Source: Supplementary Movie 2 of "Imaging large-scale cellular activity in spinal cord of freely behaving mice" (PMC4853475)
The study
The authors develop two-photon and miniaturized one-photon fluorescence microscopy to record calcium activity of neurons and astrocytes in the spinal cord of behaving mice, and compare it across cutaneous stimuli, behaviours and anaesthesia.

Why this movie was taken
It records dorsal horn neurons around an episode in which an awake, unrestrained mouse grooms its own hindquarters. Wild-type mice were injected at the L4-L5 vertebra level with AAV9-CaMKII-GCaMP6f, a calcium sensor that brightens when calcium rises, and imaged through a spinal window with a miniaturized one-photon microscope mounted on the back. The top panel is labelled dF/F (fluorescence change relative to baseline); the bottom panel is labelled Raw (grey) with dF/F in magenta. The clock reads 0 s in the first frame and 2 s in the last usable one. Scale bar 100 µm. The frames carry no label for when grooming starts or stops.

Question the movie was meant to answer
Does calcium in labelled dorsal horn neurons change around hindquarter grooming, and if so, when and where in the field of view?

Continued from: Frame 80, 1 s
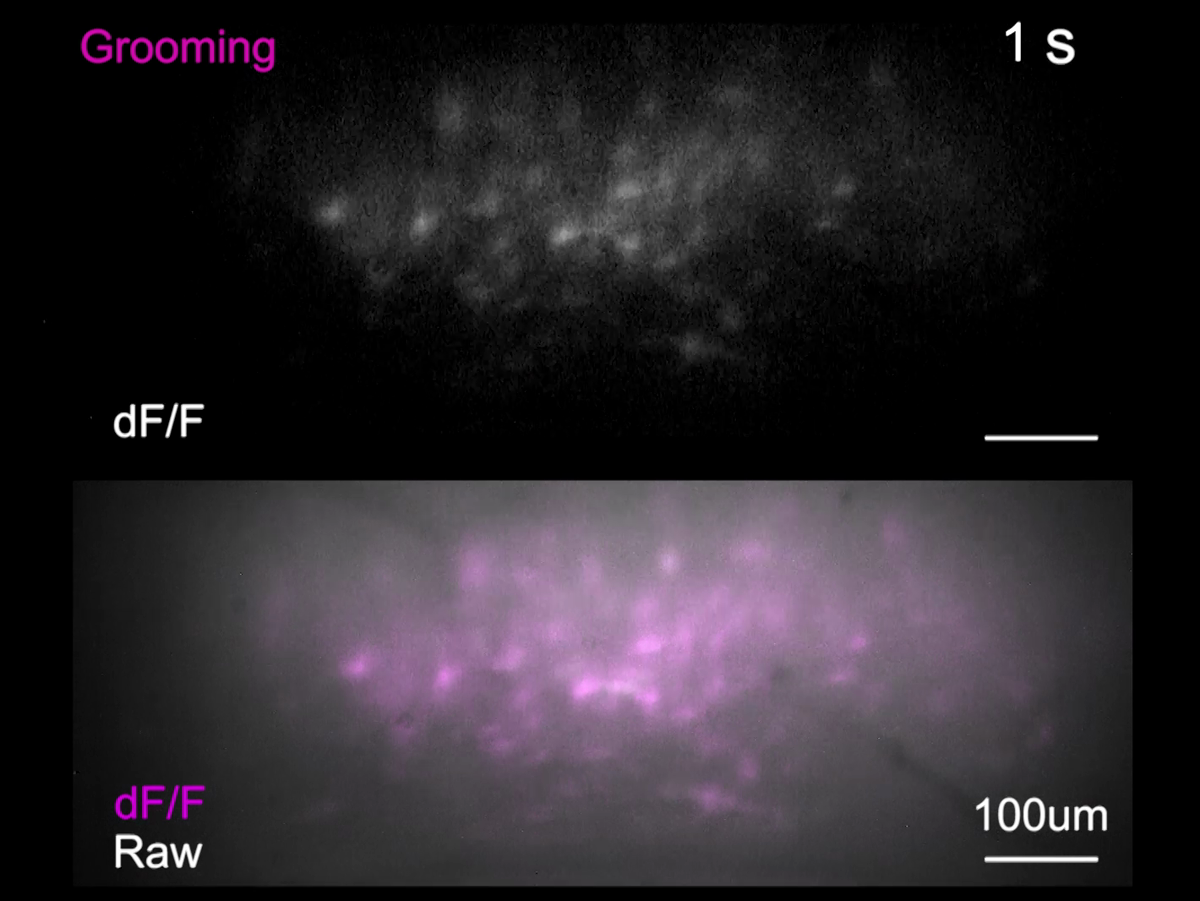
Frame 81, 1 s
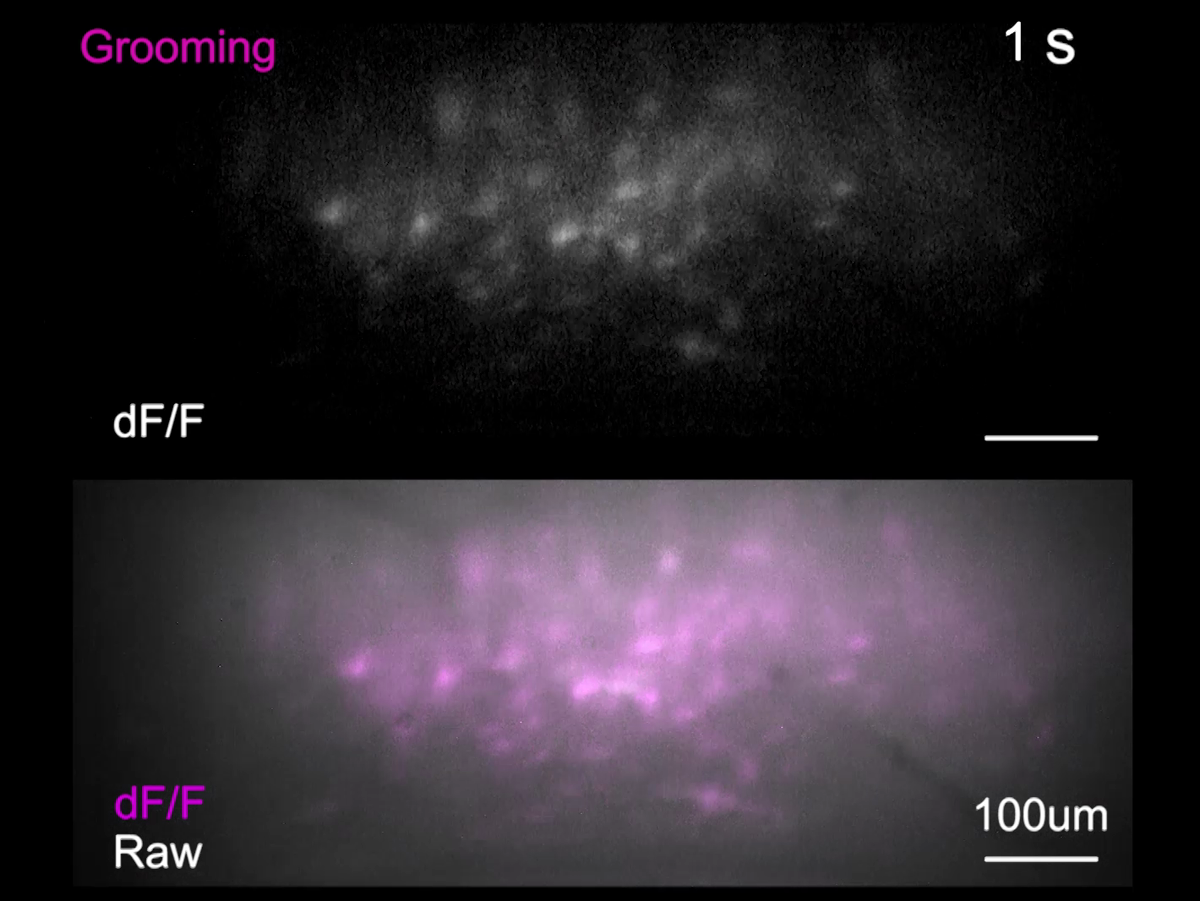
The dorsal horn population is in the steepest part of its grooming response, gaining calcium signal everywhere within a single frame. The ends of the elongated structure, the neuron just above it, the outlying cells and the cell below the main group all brighten in GCaMP6f dF/F, and the raw field gains about another 4%. Calcium entry is clearly outpacing removal, as expected if many labelled neurons have just fired together.

The rise is shared rather than shifted from one group to another: the spots below the elongated structure brighten as well, so nothing here suggests that local inhibition is trimming them. Diffuse signal rises along with the somata, probably from neuropil and out-of-focus cells driven by the same input. No clearly new soma joins. The compact spot brightens about as much as the tissue around it, so its gain need not be its own. So synchronous a change could also include a focus shift, which this single step cannot exclude.

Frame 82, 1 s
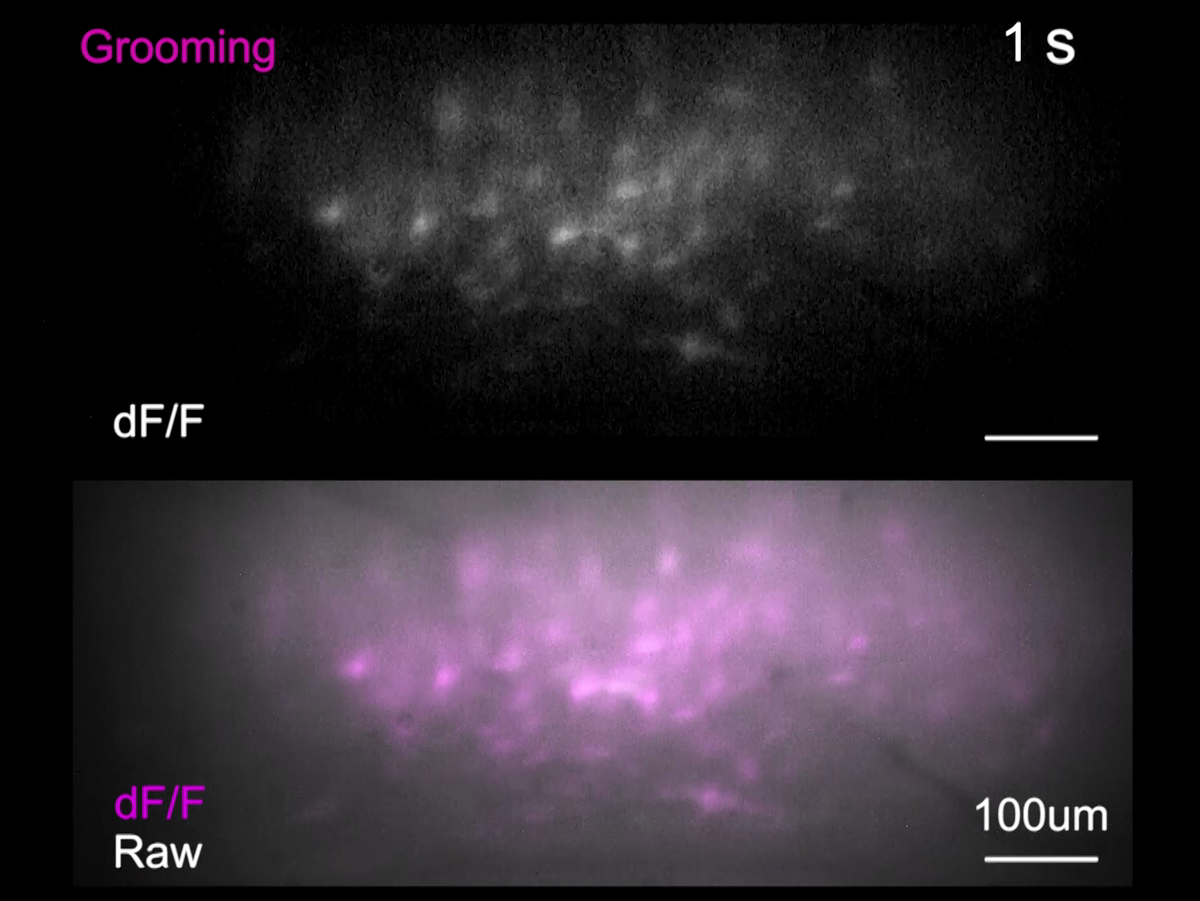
The dorsal horn response is still climbing, in the brightest neurons as well as in the tissue around them. GCaMP6f dF/F rises at the two outlying cells, both ends of the elongated structure, the neuron just above it and the cell below the main group. Raw fluorescence reaches about 55-60% above rest in the strongest cells and about a quarter above rest even at the dim margins. The gain in raw signal is already smaller than in the step before, so the burst of calcium entry may be starting to slow. Diffuse signal thickens above and beside the elongated structure, so neighbouring cells merge more with the haze, probably as labelled dendrites, axons and deeper somata load together.

The compact spot gains tint along with the tissue around it, so it need not have been recruited. A small dark-centred ring stands out at the lower edge of the responding region. Its dark centre matches a shadow already present at rest, so brightening tissue around a fixed shadow explains it better than a neuron does. No new soma clearly joins.

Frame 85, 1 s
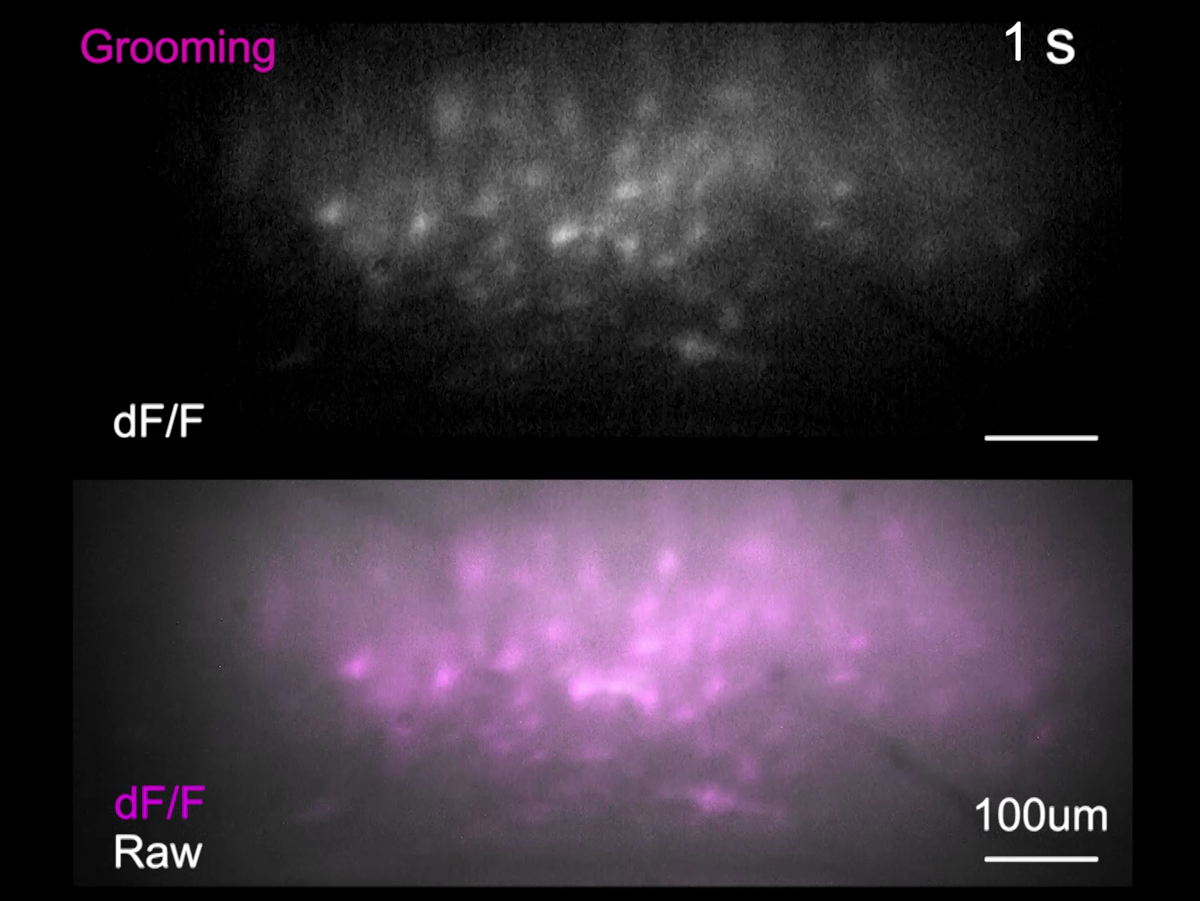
The dorsal horn response reaches the top of its grooming transient near 1.4 s. Raw fluorescence peaks here, about 60% above rest in the strongest neurons, roughly 40% in the typical tissue between them and just under 30% at the dim margins. Its rise slows sharply over these frames, so calcium entry and removal are only now coming into balance. GCaMP6f dF/F still climbs steeply in somata and haze alike, because that panel runs about 0.1 s behind the raw signal.

Continued input probably loads labelled dendrites, axons and deeper cells, whose blurred light sums over a wide area, and a faint streak below the main group becomes visible. Nearly the whole field has brightened by a similar fraction during this surge, so a small focus change could add to the neural signal. A fluctuation in blood volume is less obvious, because the visible vessel keeps the same shadow contrast. The compact spot again brightens only in proportion to its surroundings, and no new soma clearly joins.

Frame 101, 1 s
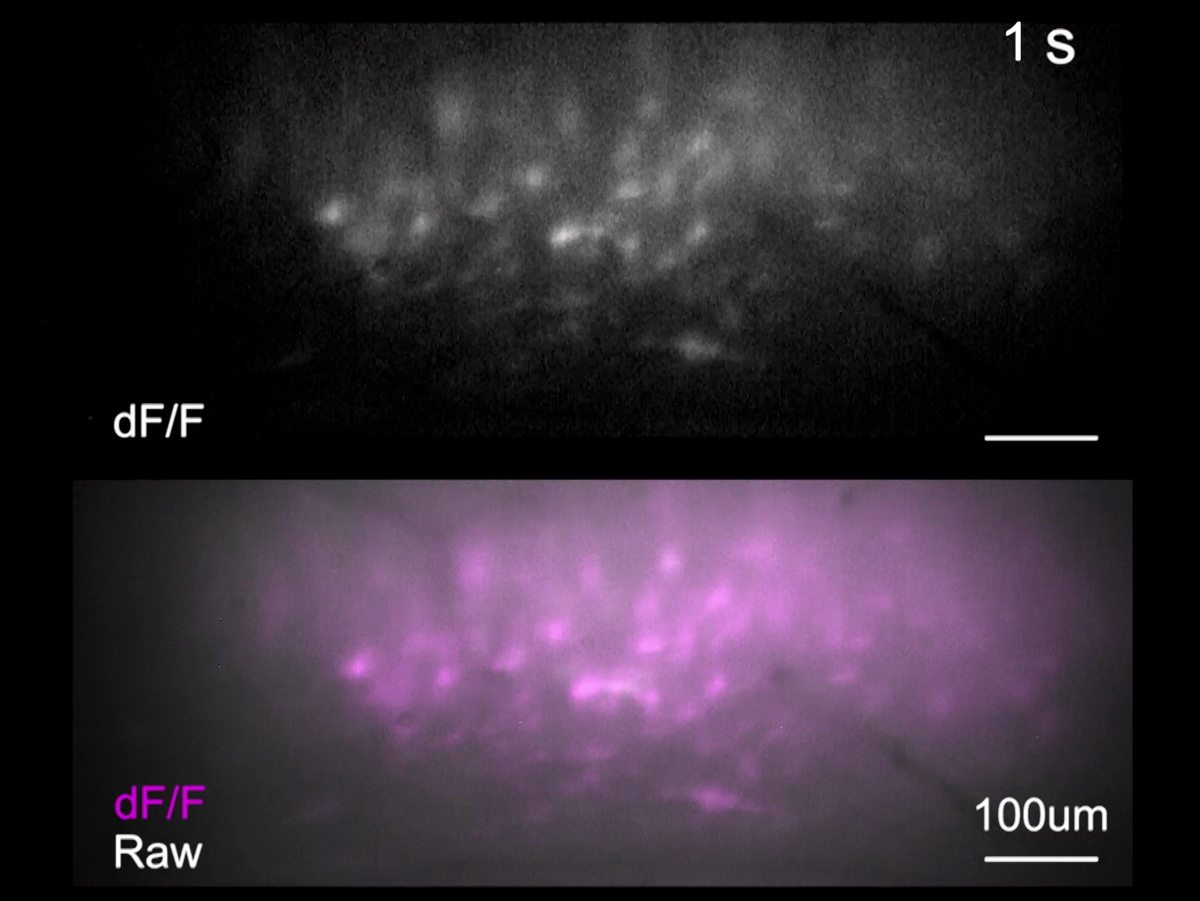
The dorsal horn response passes its peak and begins to ease before grooming is scored as over, but its neurons do not fall together. Raw fluorescence declines from the start of this interval, roughly 0.2 s before the "Grooming" label disappears near 1.6 s. The GCaMP6f dF/F panel, running slightly later, crests and then falls as the label goes. Summed drive to labelled neurons and neuropil is probably declining, letting pumps remove calcium faster than it enters.

Individual neurons diverge. The spots below the elongated structure lose signal soonest, down to half their peak by the end, and the inner of the two outlying cells drops nearly as far. The outermost cell still holds about three quarters of its peak. A few somata above and beside the elongated structure gain contrast against their surroundings until about the end of the label, so they may have taken up calcium late, perhaps from changing skin contact or limb movement as the bout closes.

An oblique vessel stands out darkly in dF/F, but its shadow has the same contrast in the raw image as at rest, so no vascular change is needed to explain the dimming.

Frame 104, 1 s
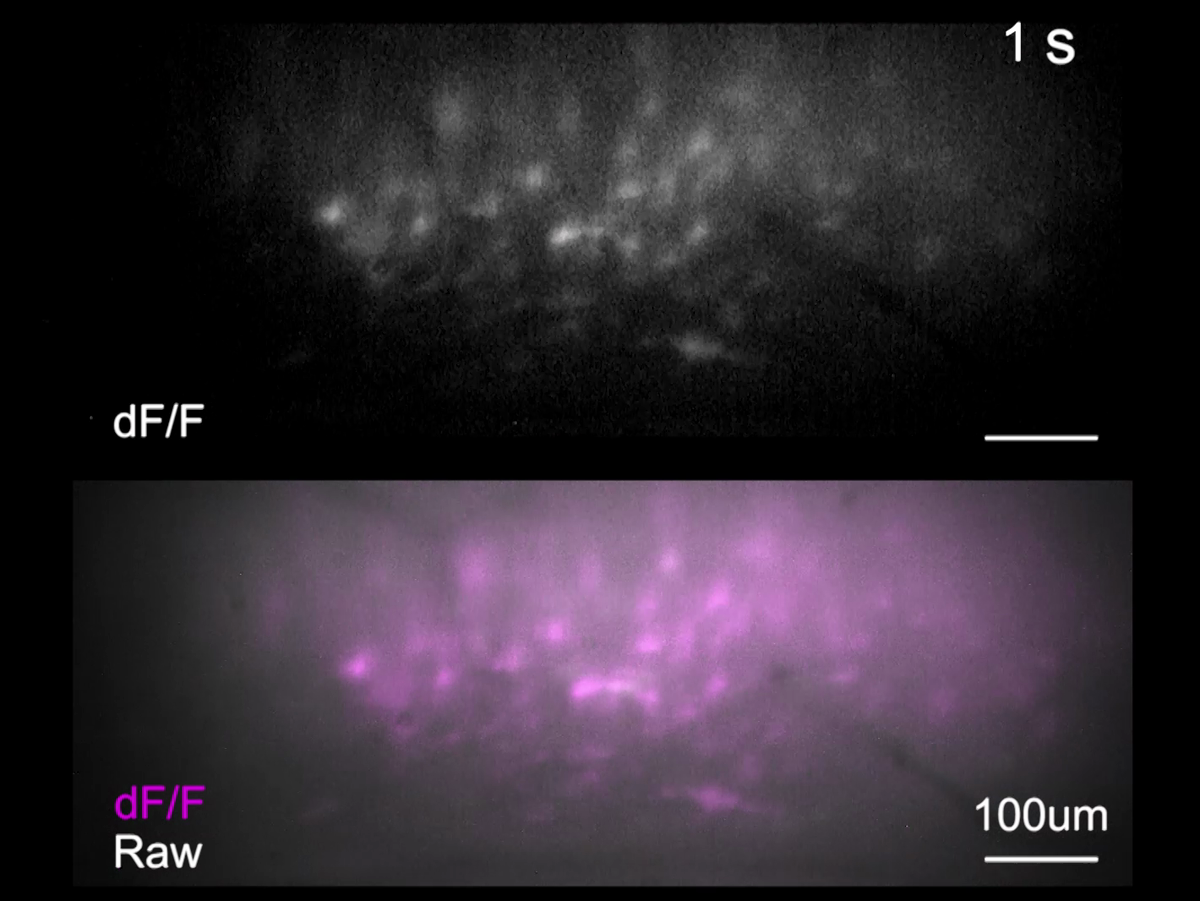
The dorsal horn population is winding down now that the grooming label has gone, and most of its neurons are clearing calcium faster than it enters. Diffuse GCaMP6f dF/F falls steadily between the cells and out toward the distant responders, whose pair of spots dims but remains distinct. The cell below the main group also dims, and the weak spots below the elongated structure fade fastest, as expected if sensory or descending drive has dropped and pumps and exchangers are restoring resting calcium.

The outermost cell loses only about 3% of its dF/F here. Both ends of the elongated structure and the neuron just above it lose about a tenth, close to the loss in the haze. Residual spiking, a larger calcium load or slower clearance could each explain the outermost cell's lag, and this stretch cannot separate them.

The landmarks stay within a few micrometres and responders fade by different amounts, which favours genuine decay over a focus shift, although a focus change could still contribute to the diffuse loss.

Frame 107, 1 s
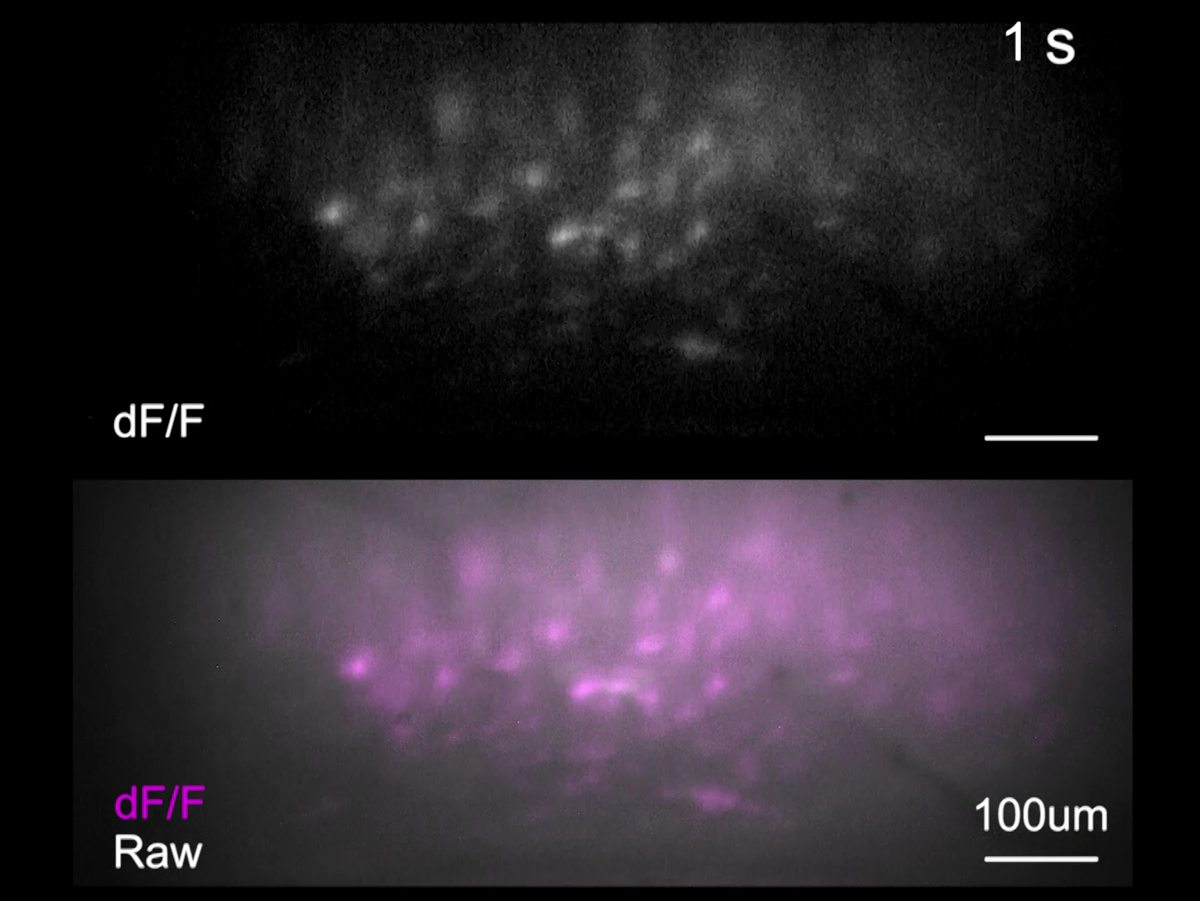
The dorsal horn keeps clearing calcium after the grooming bout, and cells and surrounding tissue are unloading together. Diffuse GCaMP6f dF/F thins at every step, most visibly above the elongated structure and toward the distant responders, where the pair of spots dims with its surroundings but remains visible. In the raw signal the haze has fallen to roughly half its peak, and so have the elongated structure, the neuron above it and the inner outlying cell. The faster emptying of the haze on the dF/F panel therefore mostly reflects its lower starting level, and does not require quicker pumping by thin dendrites and axons.

The outermost cell is the exception, keeping about two thirds of its raw peak. Residual spiking, a larger calcium load or slower clearance remain possible there. The near end of the elongated structure loses about as much as its neighbours, and the cell below the main group dims gradually. The dark-centred ring fades along with the haze, as expected for a fixed shadow surrounded by active tissue. No cell brightens, so nothing suggests renewed drive.

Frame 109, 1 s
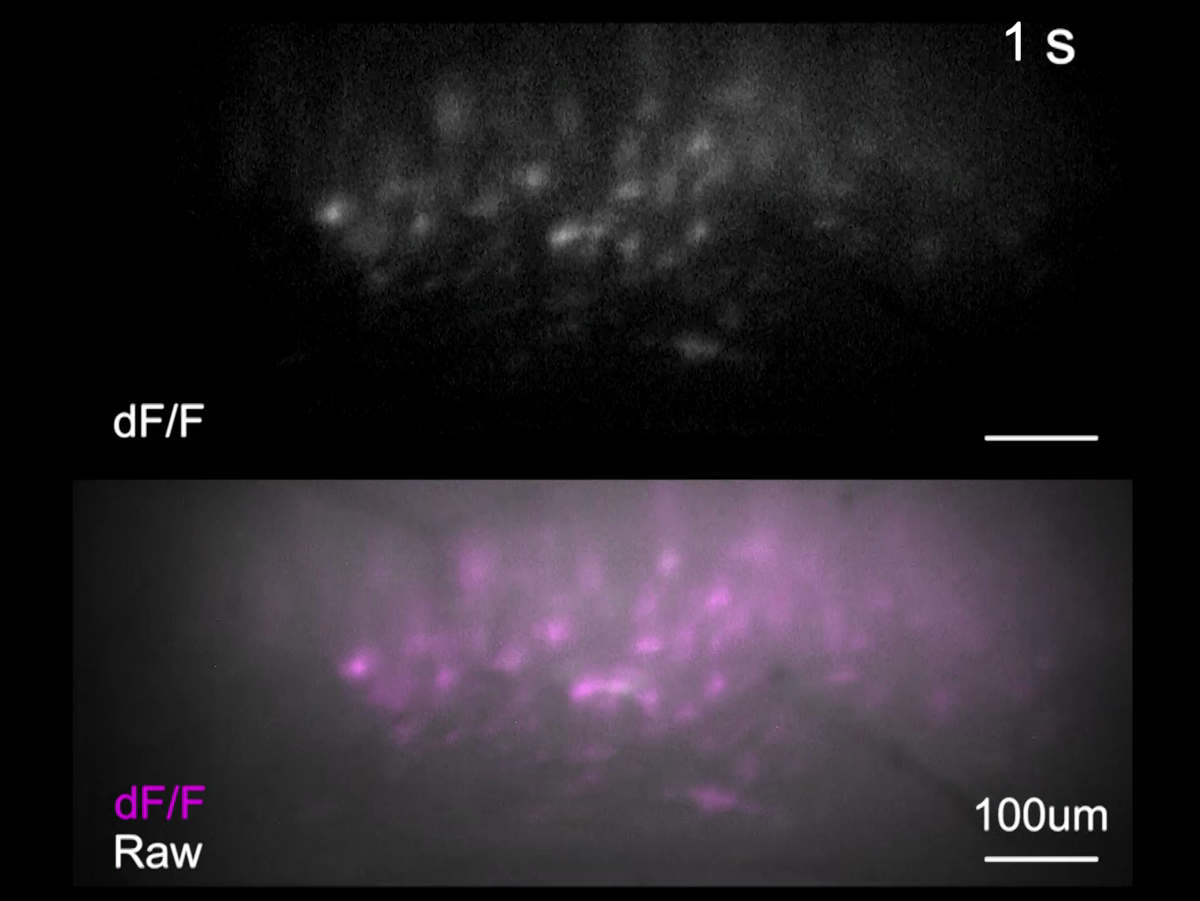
The dorsal horn neurons continue to return toward resting calcium, and the decline runs through weak and strong responders alike. The near end of the elongated structure loses another tenth or so of its GCaMP6f dF/F, and the cell below the main group dims together with its faint lateral extensions, which stay visible. The outermost cell remains the most persistent, perhaps because it still fires occasionally, started with more calcium to clear, or clears it more slowly.

Diffuse signal falls again across the responding area, and the weak spots below the elongated structure sink close to noise. Because this haze also lies over the somata, part of their dimming may be lost out-of-focus light from neuropil and deeper cells rather than their own calcium clearance. The smooth decline without any new flare suggests that synchronous drive has ended. In other neurons, GCaMP6f itself takes hundreds of milliseconds to dim, so lingering signal does not require continued spiking.

